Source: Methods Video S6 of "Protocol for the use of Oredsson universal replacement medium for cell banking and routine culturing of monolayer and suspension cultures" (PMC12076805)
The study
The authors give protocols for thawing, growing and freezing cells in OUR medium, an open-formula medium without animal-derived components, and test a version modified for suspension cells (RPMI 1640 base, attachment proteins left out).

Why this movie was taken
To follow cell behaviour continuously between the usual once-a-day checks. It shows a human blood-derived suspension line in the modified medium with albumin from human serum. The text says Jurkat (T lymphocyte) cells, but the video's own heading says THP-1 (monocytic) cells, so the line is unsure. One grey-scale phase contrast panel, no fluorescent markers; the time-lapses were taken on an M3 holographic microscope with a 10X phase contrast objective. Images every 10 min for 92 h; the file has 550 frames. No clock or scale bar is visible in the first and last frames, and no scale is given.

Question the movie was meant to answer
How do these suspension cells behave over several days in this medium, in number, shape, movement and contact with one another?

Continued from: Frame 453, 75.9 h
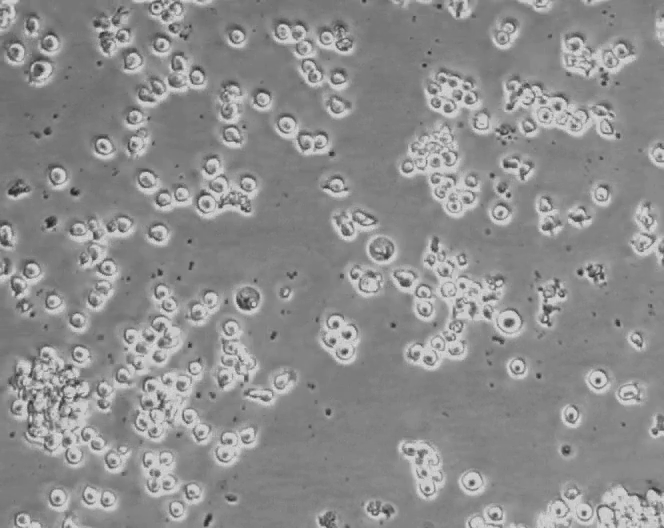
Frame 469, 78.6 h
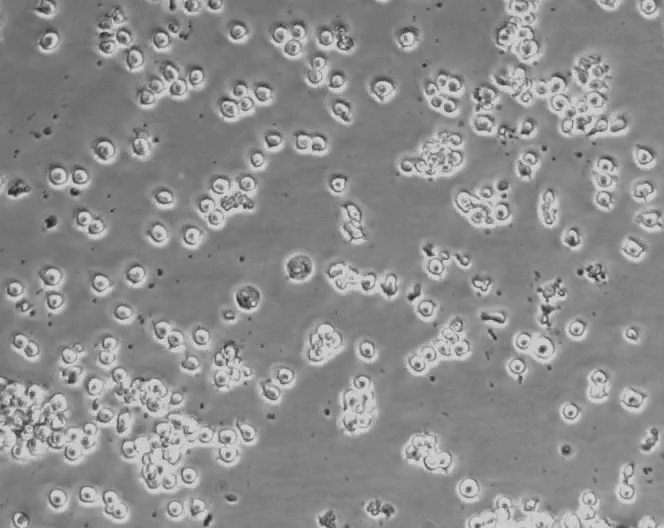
A very large cell attempts a three-way division. The large smooth, bright cell, roughly one and a half times as wide as the small single it touches, leaves the centre-right mass by 77.2 h. It shows three dark centres at 77.6 h and becomes three separate-looking cells by 77.7 h. By 78.4 h two of the three have probably rejoined, leaving one larger and one small cell beside the small bystander. This fits a multipolar mitosis with incomplete cytokinesis, although phase contrast cannot show spindle or chromosomes. In other cancer cells, polyploid cells made by cytokinesis failure or fusion often divide in this way (PMC6721694).

Around it the cells keep exchanging adhesion for crawling. The mass at centre right scatters its upper cells by 76.7 h and breaks up after 77.7 h, and one compact group has travelled several cell diameters down and left by 78.6 h. At left, rows of cells bridge the aggregate to neighbouring clusters from about 77.2 h, making a loose network. At upper right, two groups merge by about 77.2 h.

One large textured cell, touched by small motile cells from 76.4 to 77.2 h, is then displaced leftward by about three diameters, probably pushed or dragged, while the other stays put. Neither divides.

A long-stationary single at lower right becomes a touching pair between 78.1 and 78.6 h. No new fragmentation is clear.

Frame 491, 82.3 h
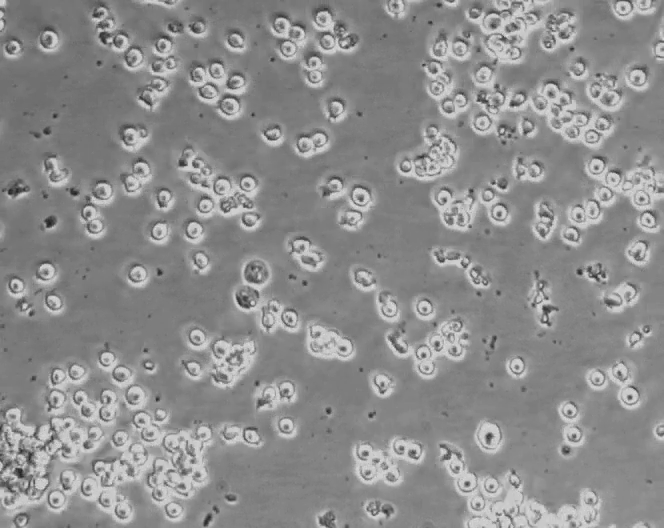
The very large cell ends its three-way division with apparently no daughters. Its last separate small daughter disappears into the larger one at 78.9 h, with no cell seen leaving, and the restored cell is again wide, smooth and bright. All three products have therefore probably re-fused, which would leave one polyploid, perhaps multinucleate cell. It then leaves the small bystander and travels several diameters with changing outline, so failed division has not stopped it moving.

The other cells keep assembling and loosening clusters, and living cells appear to move a passive neighbour. Small motile cells reach the upper large textured cell around 79.7 h, and it shifts leftward while they touch it. It stops beside the second textured cell by 81.1 h, once they have moved on, having held still while untouched. Movement confined to contact supports pushing or towing by crawling cells here. Both remain undivided.

At lower left the cell network packs into one broad aggregate by 81.1 h, then its upper side opens into spaced cells by 82.3 h. The upper-right aggregate rounds up by 79.2 h, stretches and disperses. Such reversals fit traction against weak adhesion.

A single at lower right gains a partner by 81.1 h, but a neighbour moves in from the right to form this pair, so it is contact and not division. No new fragmentation is clear.

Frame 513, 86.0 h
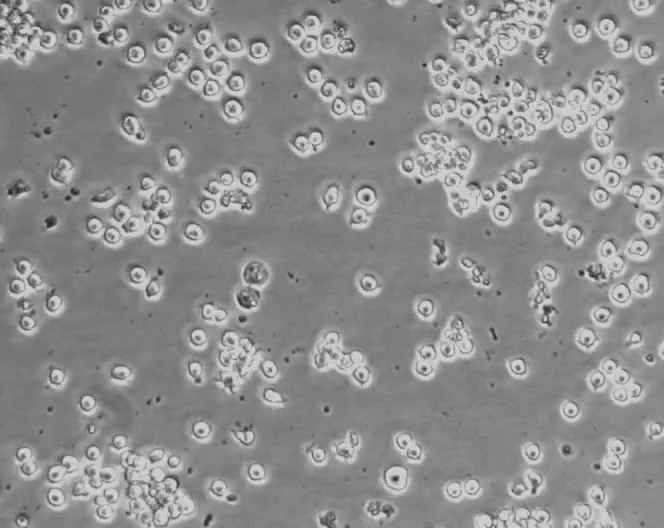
The cells dismantle the broad lower-left aggregate by packing into separate centres that pull apart. It tightens at 82.9 h, divides by 83.4 h into a part near the left edge and a dense mass joined to a trailing strand, and the strand breaks up by 84.8 h, leaving spaced singles. Local contraction and crawling in different directions probably outcompete the weak bonds between them. Upper-right groups do the opposite, linking into a broad sheet by 86.0 h, while the compact cluster below touches its neighbour, separates and rejoins.

Motile cells crowd both large textured cells at 82.9 to 83.4 h without moving them. This qualifies my pushing or towing explanation: contact alone is not enough, and how firmly these cells are held may vary. They remain undivided.

The very large, smooth, bright cell travels several more diameters left and meets a small pair. It has not divided again in the seven hours since its products re-fused, and it stays rounded and mobile, consistent with a viable polyploid cell. No new division or death is certain.

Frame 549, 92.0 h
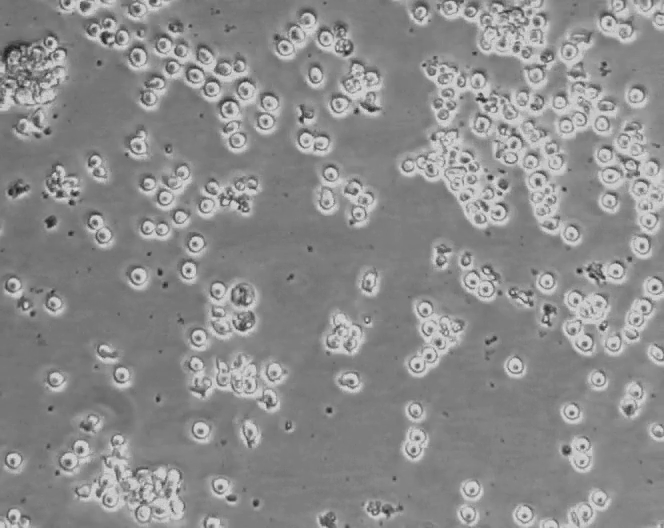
The cells end the movie still trading adhesion for crawling, now in a much denser culture. Upper-right cells break the broad sheet into a net: the compact cluster lengthens downward by 88 h, joins a row of neighbours by 90 to 91 h, and this opens into two hanging files by 92 h. At lower left the dense mass packs while its strand shortens. Tension through weakly attached partners would explain both.

Small cells beside the large textured cells at 89 to 90 h do not move them, yet the pair shifts about a cell diameter between 91 and 92 h, so pushing or towing remains likely but intermittent. Part of the granular remains at right also shifts after living cells reach it. The large smooth cell leaves view undivided, its fate unknown. A granular cluster at far left suggests further death.

Cells now number roughly 250 to 300, over threefold the start, though edge traffic blurs this. Together with the divisions seen, that indicates sustained proliferation despite scattered death, by mostly round cells that cluster reversibly.

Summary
These leukaemia cells divide without anchoring, while crawling, weak cell-cell adhesion and occasional death shape the culture. Roughly 70 to 80 mostly round, scattered cells at 0 h became about 100 by 22.5 h, about 130 by 34 h and 250 to 300 by 92 h. Large round cells resolved into touching pairs, whose members stayed together or separated within hours. Others turned granular and fragmented, sometimes within 10 to 20 min, probably by apoptosis. One very large cell tried to divide into three at 77.6 h and apparently re-fused by 78.9 h.

Division alone did not build the clusters. Groups began gathering by about 20 h, and by 46 h they were travelling and fusing. From about 50 h they assembled, stretched and broke up repeatedly, sometimes within an hour (60.3 to 61.4 h). A broad left aggregate formed by 56.7 h, opened around 72 h, repacked by 81 h and split by 83 h. Neighbouring singles and debris often stayed still, so crawling cells pulling on weakly attached partners probably drove this more than flow.

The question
Partly answered. The cells increased more than threefold, so net doubling took very roughly two days; overlap, edge traffic and a single field limit that estimate. The area they covered rose from about 11% to 30% by 64.5 h and only to about 36% by 92 h, so expansion slowed in view, by slower growth, piling up or loss over the edges. Most stayed round and unspread, while some became pointed or tailed, as at 22.5 and 72.2 h. Motility varied from nearly static singles to groups moving several cell diameters. Contact was frequent but reversible (46.0, 61.4, 72.2 and 92.0 h).

The movie therefore shows growth with scattered death in this medium. Without a control medium it cannot show whether the medium causes the clustering or changes growth. The companion THP-1 movie in the same medium also shows growth into clusters, so clustering does not settle which line this is.

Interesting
1. Clusters exchange members within an hour or so, while some groups stay compact for many hours. This could reflect regulated integrin adhesion, such as LFA-1 to ICAM-1. I am fairly sure of the reversibility, but the molecules are a guess. Blocking antibodies, actomyosin inhibitors and single-cell tracking would test it.

2. Not every large cell behaves alike. The very large cell at 77.6 h probably underwent multipolar mitosis with failed cytokinesis, a known feature of polyploid cancer cells (PMC6721694), and stayed motile until it left view at about 88 h. Two large textured cells, freed from a cluster at 60.3 and 64.1 h, never divide and may be damaged or swollen. One travelled about six diameters before 66 h, often untouched, then stayed put for 25 h; the other shifted mainly when small cells touched it. DNA-content, nuclear, viability and membrane dyes would separate these states.

3. Granular remains persist for tens of hours, even among living cells at the centre (58.9 to 92.0 h). A cell that fragmented at about 20 h stayed as a rounded remnant and shrank again only after 42.6 h. Clearance looks inefficient, perhaps less expected of monocytic than T cells, but this is weak evidence about identity: uptake of small fragments could be missed. pH-sensitive labelled apoptotic cells would test uptake; STR profiling and CD3/CD14 staining would test identity.

